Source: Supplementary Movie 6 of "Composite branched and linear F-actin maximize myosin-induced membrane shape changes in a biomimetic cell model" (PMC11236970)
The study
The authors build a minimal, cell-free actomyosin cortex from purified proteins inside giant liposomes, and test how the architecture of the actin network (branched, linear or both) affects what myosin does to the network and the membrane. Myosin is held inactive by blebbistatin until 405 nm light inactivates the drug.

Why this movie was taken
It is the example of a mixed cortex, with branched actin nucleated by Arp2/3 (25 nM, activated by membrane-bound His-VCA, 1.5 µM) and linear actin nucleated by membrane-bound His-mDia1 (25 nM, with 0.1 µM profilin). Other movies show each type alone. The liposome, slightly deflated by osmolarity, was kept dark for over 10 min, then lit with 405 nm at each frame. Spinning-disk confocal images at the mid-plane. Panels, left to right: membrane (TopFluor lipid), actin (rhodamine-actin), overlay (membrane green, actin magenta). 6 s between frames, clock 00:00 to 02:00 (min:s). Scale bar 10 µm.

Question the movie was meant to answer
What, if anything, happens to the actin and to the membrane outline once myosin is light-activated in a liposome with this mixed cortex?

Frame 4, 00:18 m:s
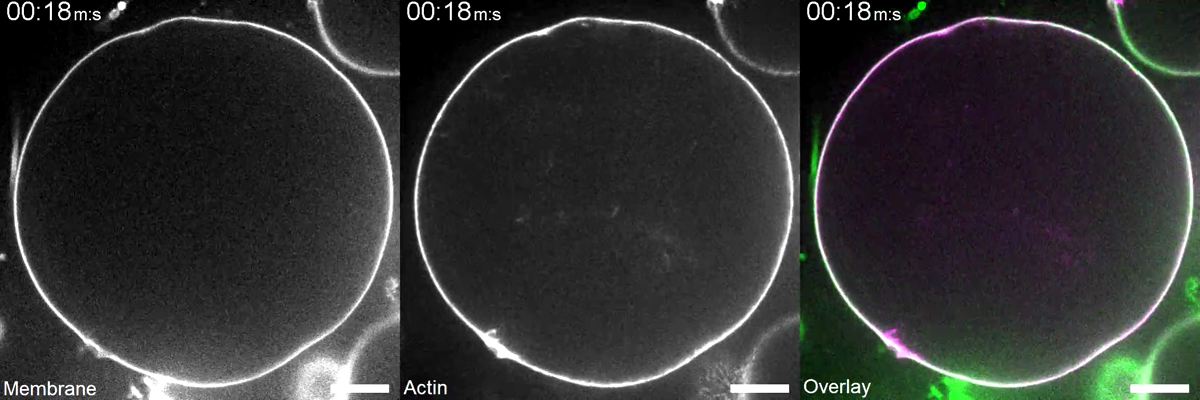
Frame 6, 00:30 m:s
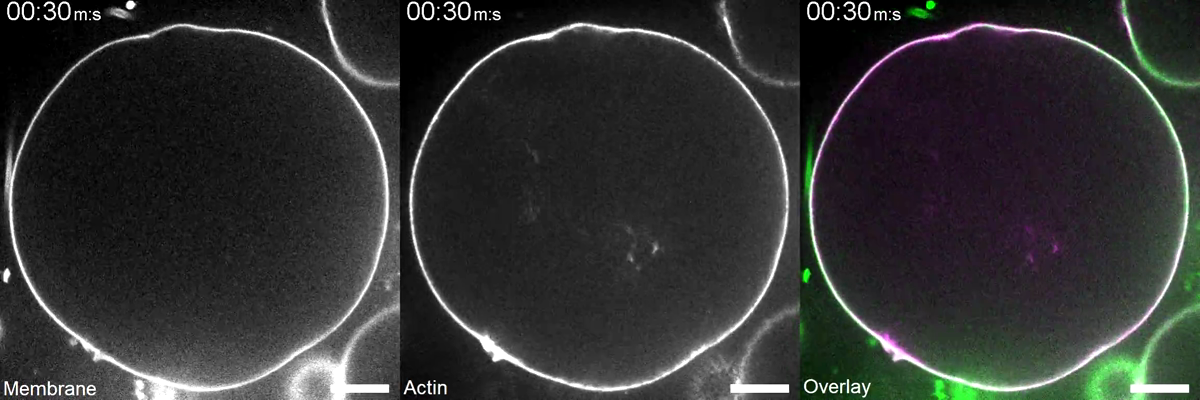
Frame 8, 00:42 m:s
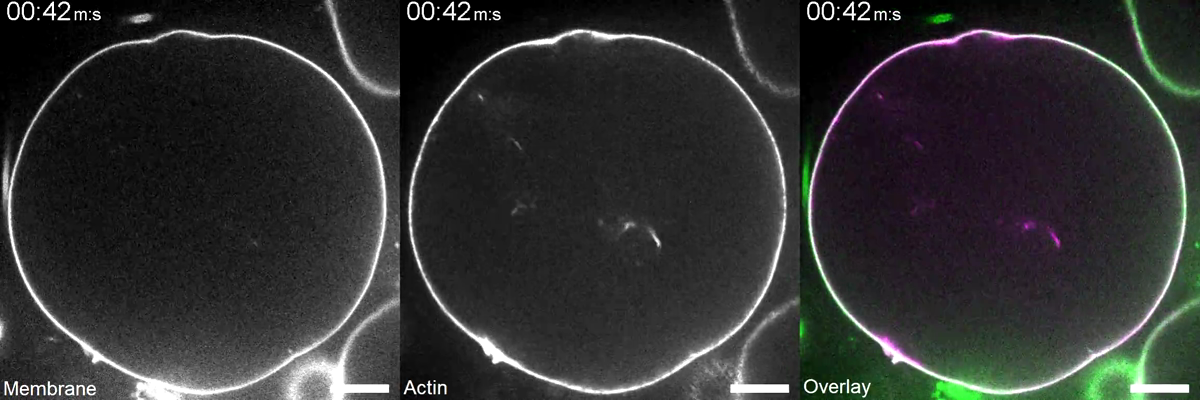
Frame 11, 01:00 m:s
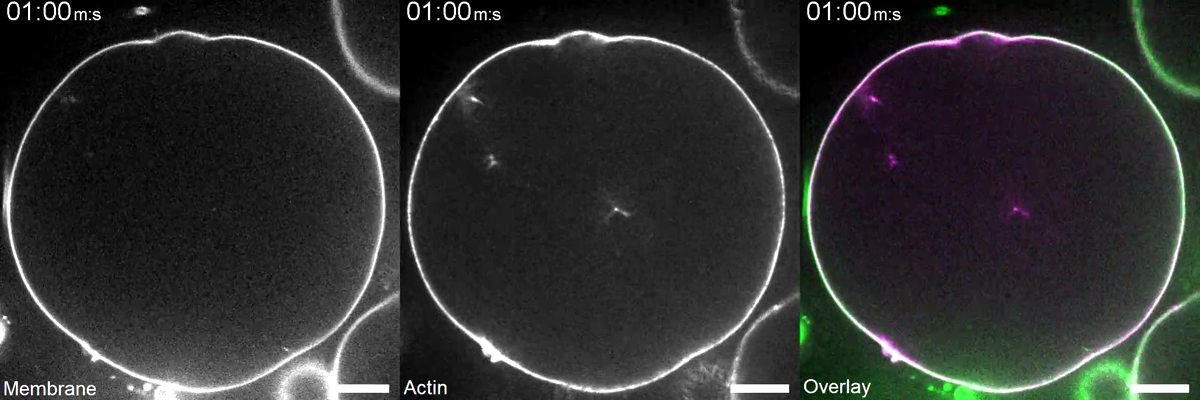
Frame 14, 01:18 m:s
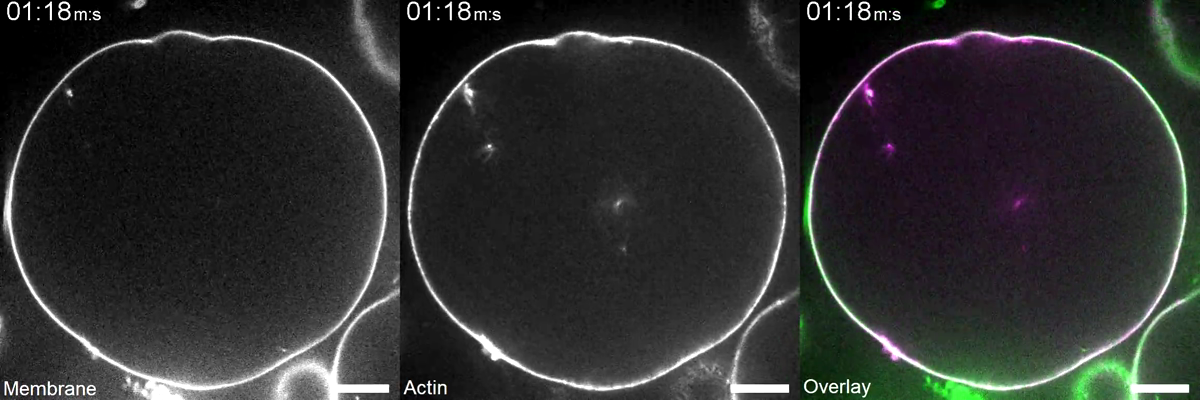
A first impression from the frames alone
The bump and dents may be a slice through a ring-shaped contractile groove, or through a bundle strung across the bump base. Two actin-rich dents frame a short bulging stretch. Diffuse actin haze lies under it, and a short streak lies just inside the shell beside it from about 01:12. The paired dents could be a cross-section of a closed groove, or the ends of a bundle acting like a bowstring that leaves the membrane between them bulging. Either would be a local, self-organised contractile structure in a cortex with no imposed pattern. One plane shows the pair and the haze; the geometry is inference.

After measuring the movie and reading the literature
Apparent bump is membrane left between two dents
In one cell-sized liposome, membrane dips inward at two actin-rich spots about 11 micrometres apart and the stretch between them only looks like a bump; no ring or bowstring joining them was detected, though a single image plane cannot rule out a ring.

What cannot be settled comes first: this is one bump in one liposome, in one plane, with no myosin label. A ring cannot be directly tested.

After myosin is switched on, two concave dents appear at the top of the liposome, either side of a short convex stretch, with thickened actin at both and a diffuse actin glow beneath. The first reader saw this correctly.

The 'bump' is not pushed out. Its apex moves from 1 to 10.7 px inside the fitted circle, and the dents to 15 and 20 px. It is the part of a sinking cap that sank less. Some of its 13 px approach to the centre, about 5 px, is shrinkage of the whole section. Actin over the apex is not thinned, unlike a bleb from torn cortex.

Are the dents one structure? Evidence is mixed. A patch already marks the left site before contraction, and actin on the right gathers later and then fades. But in depth the two deepen almost in step, as one structure would. Their spacing is noisy during formation, 56-69 px, then 58-63 px for over a minute. A closing ring would narrow; a stalled one would not.

A bowstring was searched for. At 8-20 px under the apex the fitted line is 1-4 grey levels, within control stretches, against 40 for a real streak. Nearer the rim a fit gave 3.5-8.8 grey without controls; I read this as the rim's shoulder, but a faint bundle is not excluded.

The glow is real, 34 to 59 grey with a neighbouring control at 32-33, and has a weaker, later membrane counterpart, which suits tilted membrane or out-of-focus aster and also a dome. In Movie S7 individual dents carry the same glow. Actin-rich dents with glow are in 3 of 3 other mixed movies opened, S8 and S9 by eye, and membrane dents in 0 of 2 single-architecture movies. So dent and glow do not need a ring.

The paper plots this same liposome in Fig 2i, with low curvature on both sides of the bump, and its z-projections of other liposomes show scattered asters. Contractile rings in vesicles are known at vesicle scale (PMC8050101, PMC11607352).

Verdict: observation confirmed; ring or bowstring not supported. Two neighbouring contracted patches, essentially the paper's account, are likeliest (about 75%); that they pull is inference. A z-stack of the cap would decide.

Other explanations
1. Closed ring-shaped groove around a dome, about 8%. For: paired dents with actin at both, deepening in step; membrane haze inside the bump. Against: separation 58-63 px for over a minute; unlike actin histories; haze leans to one side; no clear ring in three z-projections of other liposomes. A stalled ring would hold its width, so not excluded.
2. Bundle across the base, about 8% (in plane 5%, out of plane 3%). For: near-rim chord fit gives 3.5-8.8 grey, not compared with control sectors, so a faint bundle of that size is possible; late rise in convexity. Against: no peak above controls at 8-20 px depth; injected 10-40 grey bundles add about their own brightness. The chord through the concave points lies only 6-8 px below the apex, on the rim shoulder and just above the controlled range.
3. Bleb or pressure-driven bulge, about 4%. Against: apex moves inward, actin there not thinned.
4. Focus or stage drift, about 3% as cause. Section shrinks, so a z-shift may add to displacement and haze, but it does not make two local concavities with actin at both.

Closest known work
PMC11236970 (opened; source): nearest. Same liposome; local dents and surface asters reported. Left over: only the measured dent-bump-dent geometry and the inward apex, which is a detail.
PMC8050101 (opened, passages): bundled actin rings in vesicles; one membrane-anchored ring-like structure constricted and furrowed the vesicle, then slid into a cluster. Same: myosin deforms a GUV. Differs: bundled, vesicle-scale, 2 h.
PMC11607352 (opened, passages): MinDE-positioned rings furrow vesicles; bleb-like areas delimited by bundle attachments. Differs: MinDE drives that bulging.
PMC12139798 (opened, passages; preprint): actomyosin liposomes bleb by cortex detachment or rupture. Differs: outward blebs.
PMC11551154 (tried, not available): contractile ring-like formation, same authors; known only from its title in a reference list.

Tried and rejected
Not supported: closing of the pair after frame 8; haze preceding the dents (half-rise frame 7 against 5 and 7); a sharp bundle 8-20 px under the apex.
Limits: the near-rim chord fit (3.5-8.8 grey) had no control sectors and is read as rim shoulder by inference. Contrasts of 84 and 215 grey for filaments elsewhere are single-pixel maxima, not fit amplitudes, and are not used as a threshold. The left-before-right order rests on curvature half-times and is not matched by depth. The haze control (110-120 deg) is flat, but the right-dent sector 76-84 deg also brightens (37 to 52) and the bottom-right sector dims (82 to 54), so background is uneven. S7 haze uses a simple ray-peak outline; its 240-deg sector is back to 27 by frame 31 as the patch moves. Duplicate frames: none.

